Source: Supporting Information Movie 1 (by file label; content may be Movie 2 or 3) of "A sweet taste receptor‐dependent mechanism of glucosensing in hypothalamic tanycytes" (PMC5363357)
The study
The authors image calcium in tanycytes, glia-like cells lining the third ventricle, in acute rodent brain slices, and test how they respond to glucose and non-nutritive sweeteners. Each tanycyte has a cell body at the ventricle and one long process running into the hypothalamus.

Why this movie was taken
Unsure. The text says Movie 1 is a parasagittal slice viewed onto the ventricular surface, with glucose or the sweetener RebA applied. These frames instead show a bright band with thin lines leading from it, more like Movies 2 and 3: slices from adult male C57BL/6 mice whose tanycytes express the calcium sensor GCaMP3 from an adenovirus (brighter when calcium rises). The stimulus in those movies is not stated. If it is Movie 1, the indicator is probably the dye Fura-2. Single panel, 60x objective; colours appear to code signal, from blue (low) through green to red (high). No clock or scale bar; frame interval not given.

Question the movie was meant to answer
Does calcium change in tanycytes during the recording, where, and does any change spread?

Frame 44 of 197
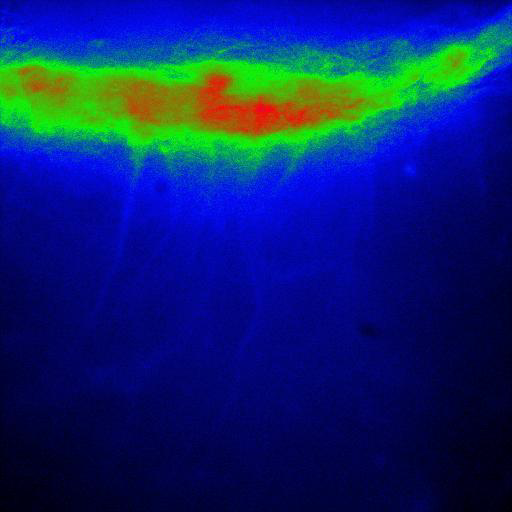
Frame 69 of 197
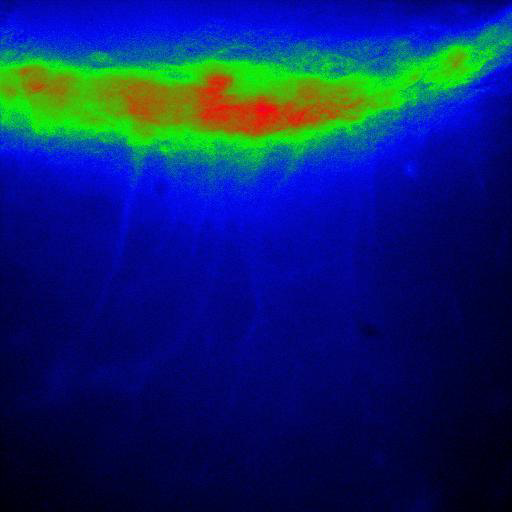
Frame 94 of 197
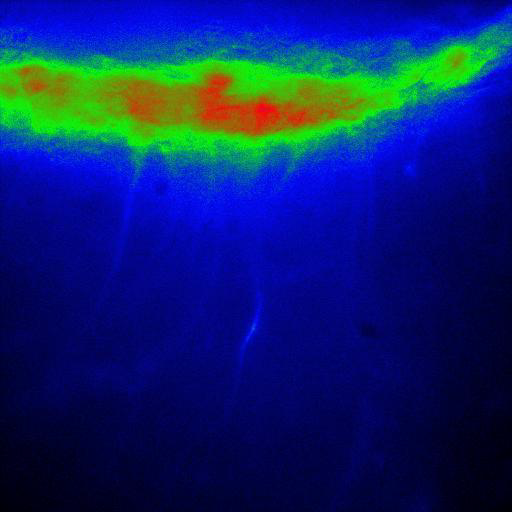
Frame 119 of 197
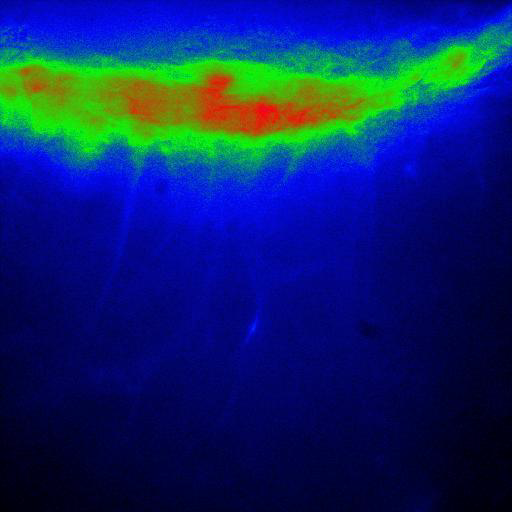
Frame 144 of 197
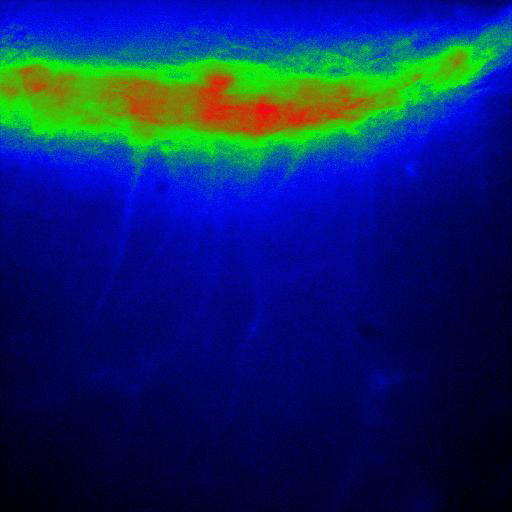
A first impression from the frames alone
A hot spot in one process ignites and spreads calcium in both directions while the wall stays quiet. Seen: weak flickers at 77 and 81, sudden lighting of a short length at 82, then pulses that extend the lit length toward both the wall and the parenchyma until about 92. The cell bodies the process heads toward do not follow. It is among the most conspicuous local changes against background in the movie. Inference: a process segment may be a semi-independent signalling compartment, recruiting neighbouring stores outward from a cluster of release sites or entry channels.

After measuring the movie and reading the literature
Calcium flares start mid-fibre in a tanycyte
In one brain slice, a fixed spot partway along one fibre, probably a tanycyte's, flared with calcium in three separate large bursts that spread a short way in both directions, with no rise detected in the cell-body layer above it.

What cannot be tested comes first: there is no single-cell labelling, no drug, no second slice and no clock. Cell identity is inferred and mechanism is unknown.

A tanycyte sits on the wall of the third ventricle and sends one long process into the hypothalamus. Calcium is usually pictured as starting at the cell body and running down the process. In one process here it starts partway along.

A fixed spot flickers at frames 77 and 81 and lights abruptly at 82. The lit stretch lengthens from 20 to 52 pixels at half maximum while its width stays near 6, so it is not glare. Points 20, 30 and 40 pixels away respond later and more weakly on both sides. Three of three large bursts spread both ways; none raises the segment next to the wall. Of 72 soma-sized wall tiles above it, none rises before or during the first burst, although the same measure finds visible wall events. A weak tail toward the wall exists but fades on the way.

Some evidence limits this. In the companion file s002, same slice, the spot flares again at frames 25-29, but the wall side of the process was already raised from frame 22. There the spot amplifies an arriving signal; it does not start one. It is also the only site of its kind I can show. A second process, at right, carries eight of eight events inward from its deep end, and four of eight reach the same point and stop. A distal spot at left fires five times after frame 22, once with a wall patch and once while that patch is fading.

The reader's observation holds. The interpretation, a semi-independent compartment, fits the main movie but not fully s002. Recruitment of neighbouring stores is not shown: spread that weakens and retracts also fits diffusion from one source. A crossing fibre remains possible, though the signal follows the resting process and staining restricts the sensor to tanycytes.

The source paper says processes carry calcium in anterograde and retrograde directions and cites two movies, probably these. In the passages read, including the whole Discussion, it does not describe a mid-process source or a recurring site, and Figure 7 plots the cell layer. The nearest later paper evokes waves from the soma; Muller glia have local process signals. What is left as new is narrow: one mid-shaft source in one probable tanycyte process. I rate it a new case of a known kind.

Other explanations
1. Soma event hidden in the bright wall (about 10%). For: thick, overlapping, blurred wall. Against: 0 of 72 tiles rise before or during the burst, the segment nearest the wall is flat, and the method detects visible wall events.

2. Another cell or another process crossing here, including a parenchymal fibre (about 15%). For: a compact bright point and no single-cell labelling. Against: the lit length follows the curve of the resting process for about 100 px; staining places the sensor in vimentin-positive tanycytes and not in neurons or GFAP astrocytes of the parenchyma.

3. Signal arriving from the distal end, out of focus (about 5%). For: a second process at right carries exactly such signals: 8 of 8 events appear at y 480-500 at the same time or first and move wallward, and 4 of 8 reach y 380 before dying. Against, for the hot spot: nothing beyond row 395 rises, and the spot leads both flanks.

4. Regenerative spread with store recruitment, the reader's mechanism. For: half-maximum length grows from 20 to 52 px with nearly constant peak (254 to 276). Against: amplitude falls with distance and the length retracts between pulses. Sensor saturation would also broaden the profile. Undecided.

5. Artefact of drift, splice, focus or display (under 2%): checks.

6. Triggered by the right-hand process or a shared event: a faint glow at right overlaps in time, but the time courses do not correlate beyond chance (0.19 against a null maximum of 0.26).

7. Damage from slicing or viral overexpression: not testable.

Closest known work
Nearest opened: PMC5363357 (source): processes propagate in both directions, probably from this recording. Left as new: a mid-process starting site, its recurrence and the weakening spread with a quiet wall.

PMC7322081 (opened): infrared stimulation of a tanycyte soma sends calcium down the process at 2.4 um/s. Same cell and conduction; evoked and soma-first.

PMC5681271 (opened): ATP release travels outward along tanycyte processes after amino acids; evoked, no local foci in the passages read.

PMC8806189 (opened): Muller glia have compartmentalised calcium, including spontaneous transients, and lateral processes active without the stalk. Same principle in another radial glia; developing retina, side branches.

PMC8706707 (opened): spontaneous non-spreading and spreading events in zebrafish cerebellar radial glia.

PMC7957061 (opened): model of spontaneous calcium in thin astrocyte processes.

PMC4632942 and PMC11649242 (not opened; abstract openings only): local astrocyte domains, and local versus whole-cell calcium.

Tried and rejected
My first report counted at least three other fixed foci. That was wrong: the sites at (380,380), (348,480) and (364,442) fire in sequence along one path and are best read as one process carrying wallward signals, 8 events of which 4 reach y 380. So one site of self-starting two-sided spread is shown, not several.

The left distal spot fires 5 times after frame 22. Frames 54-61 coincide with a wall patch (and so does the earlier one near frame 5). At frame 65 the patch is still fading (9-15 units). Only 70-81 and 101-104 lack a clear wall partner. Its spread was not measured.

In s002 the flare is preceded by activity on the wall side, which goes against 'lights by itself' there.

A hard-stepped colour decode gave false peaks near row 339; replaced by B+2G+3R, same conclusion. A wall correlation map was uninformative (0.54, within the null of 0.23-0.70). Some quiet windows in the wall have rises up to 16 units, so the wall is not silent throughout, only in this event. Frames 1-22 were excluded from counts because of the early fading. No speeds: no scale or clock.

